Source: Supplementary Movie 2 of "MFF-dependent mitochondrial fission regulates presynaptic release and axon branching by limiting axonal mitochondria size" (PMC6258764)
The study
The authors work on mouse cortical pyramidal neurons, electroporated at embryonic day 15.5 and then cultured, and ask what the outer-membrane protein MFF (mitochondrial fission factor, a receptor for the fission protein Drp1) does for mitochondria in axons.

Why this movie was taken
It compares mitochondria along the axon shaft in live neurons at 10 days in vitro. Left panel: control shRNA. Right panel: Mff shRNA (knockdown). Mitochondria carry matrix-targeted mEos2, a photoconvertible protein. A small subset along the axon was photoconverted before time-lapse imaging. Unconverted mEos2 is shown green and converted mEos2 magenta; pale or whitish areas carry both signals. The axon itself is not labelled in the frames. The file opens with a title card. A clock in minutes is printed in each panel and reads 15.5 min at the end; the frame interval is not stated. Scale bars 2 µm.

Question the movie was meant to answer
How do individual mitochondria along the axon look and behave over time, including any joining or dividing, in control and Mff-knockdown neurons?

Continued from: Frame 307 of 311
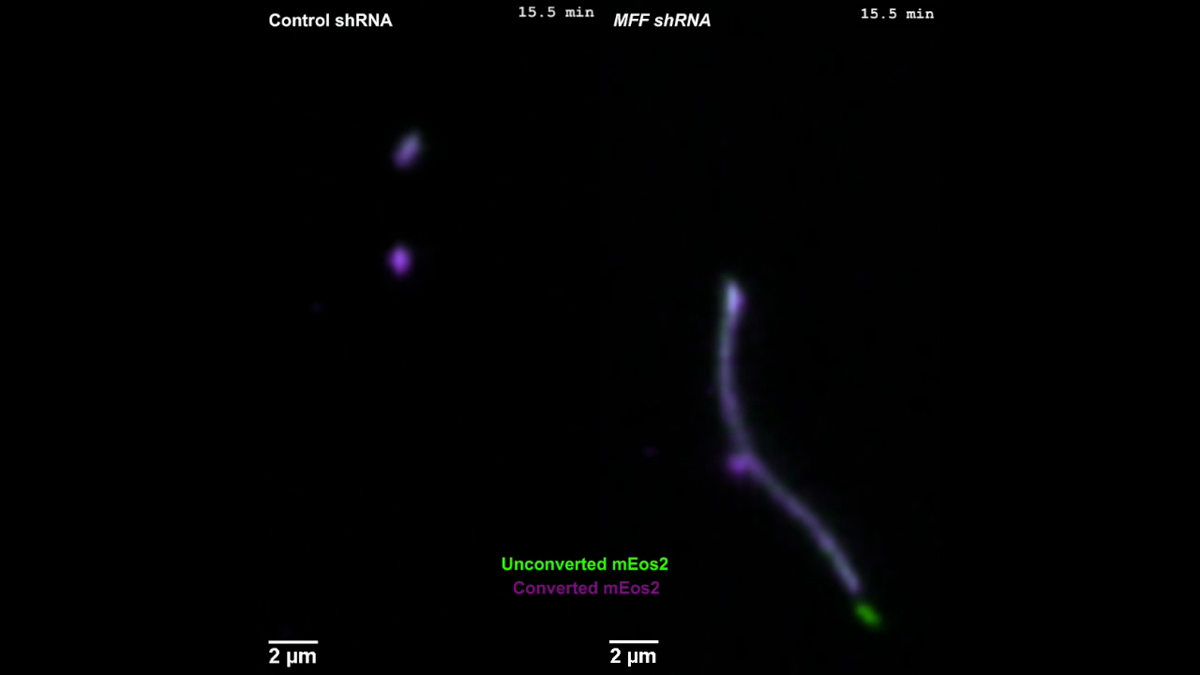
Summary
Axonal mitochondria keep their size through a balance: mitofusins and OPA1 fuse them, Drp1 recruited by receptors such as MFF divides them, and motors bring partners together. Matrix mEos2 reports whether partners share contents.

At time zero the control axon held separate mitochondria of 1–2 µm, while the MFF-depleted axon held one of about 4 µm and one of about 10 µm. A control pair lay together from 2 min with labels still distinct, shared both forms by 3.5 min and was two short organelles with similar label ratios by 7 min. One daughter then left; the other stayed short and docked to 15.5 min.

In the knockdown, the two long mitochondria moved as one unit of roughly 14 µm between 1.5 and 2 min. Converted protein entered the unconverted end by 3.5 min, much of the mixing was done by 5 min, and the labels were nearly even by about 9 min. The organelle travelled both ways past a docked dot without visibly dividing through 15.5 min.

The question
Control mitochondria are short, mostly docked between moves, and undergo brief fusion followed within minutes by fission (frames 163 and 205). MFF-depleted mitochondria are long from the start (frame 121), still move and fuse (frame 163), and then remain joined while their matrix mixes (frames 205–307), with no division seen. In both axons some organelles pass without exchanging label.

The movie answers clearly how these particular mitochondria look and behave. It only partly answers what MFF does: the pattern fits continued fusion with reduced fission, and the study's motility movie shows the same contrast in length in another pair of axons. But one axon stretch per condition over 15.5 min gives no rates, Drp1 and knockdown level are not shown, and some of the length may have been set before the organelles entered the axon.

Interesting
1. Label evens out over minutes along the 14 µm tubule but within about 30 s in the 3 µm control union. A longer diffusion path could explain that difference, but in other cells photoactivated matrix GFP fills its compartment within about 2 s (PMC3981180), so narrow necks, cristae or incomplete inner-membrane fusion may slow exchange. Fairly sure of the slowness, unsure of the cause. Test: local photoconversion within single tubules, faster imaging and electron microscopy.

2. The knockdown's docked dot keeps its place and mainly converted label while the long mitochondrion repeatedly slides past. It may be anchored, perhaps at a presynaptic site, and unable to fuse. Sure that it stays; its fusion state is a guess. Test: image a presynaptic marker and membrane potential (TMRM), and deplete syntaphilin, a known axonal anchor.

3. The 14 µm mitochondrion moves, reverses and bends without breaking, so length alone does not block transport. Fairly sure for this organelle. Motors may be distributed along it and coordinated. Test: compare speed and pausing with length across many axons, with labelled motors or adaptors.

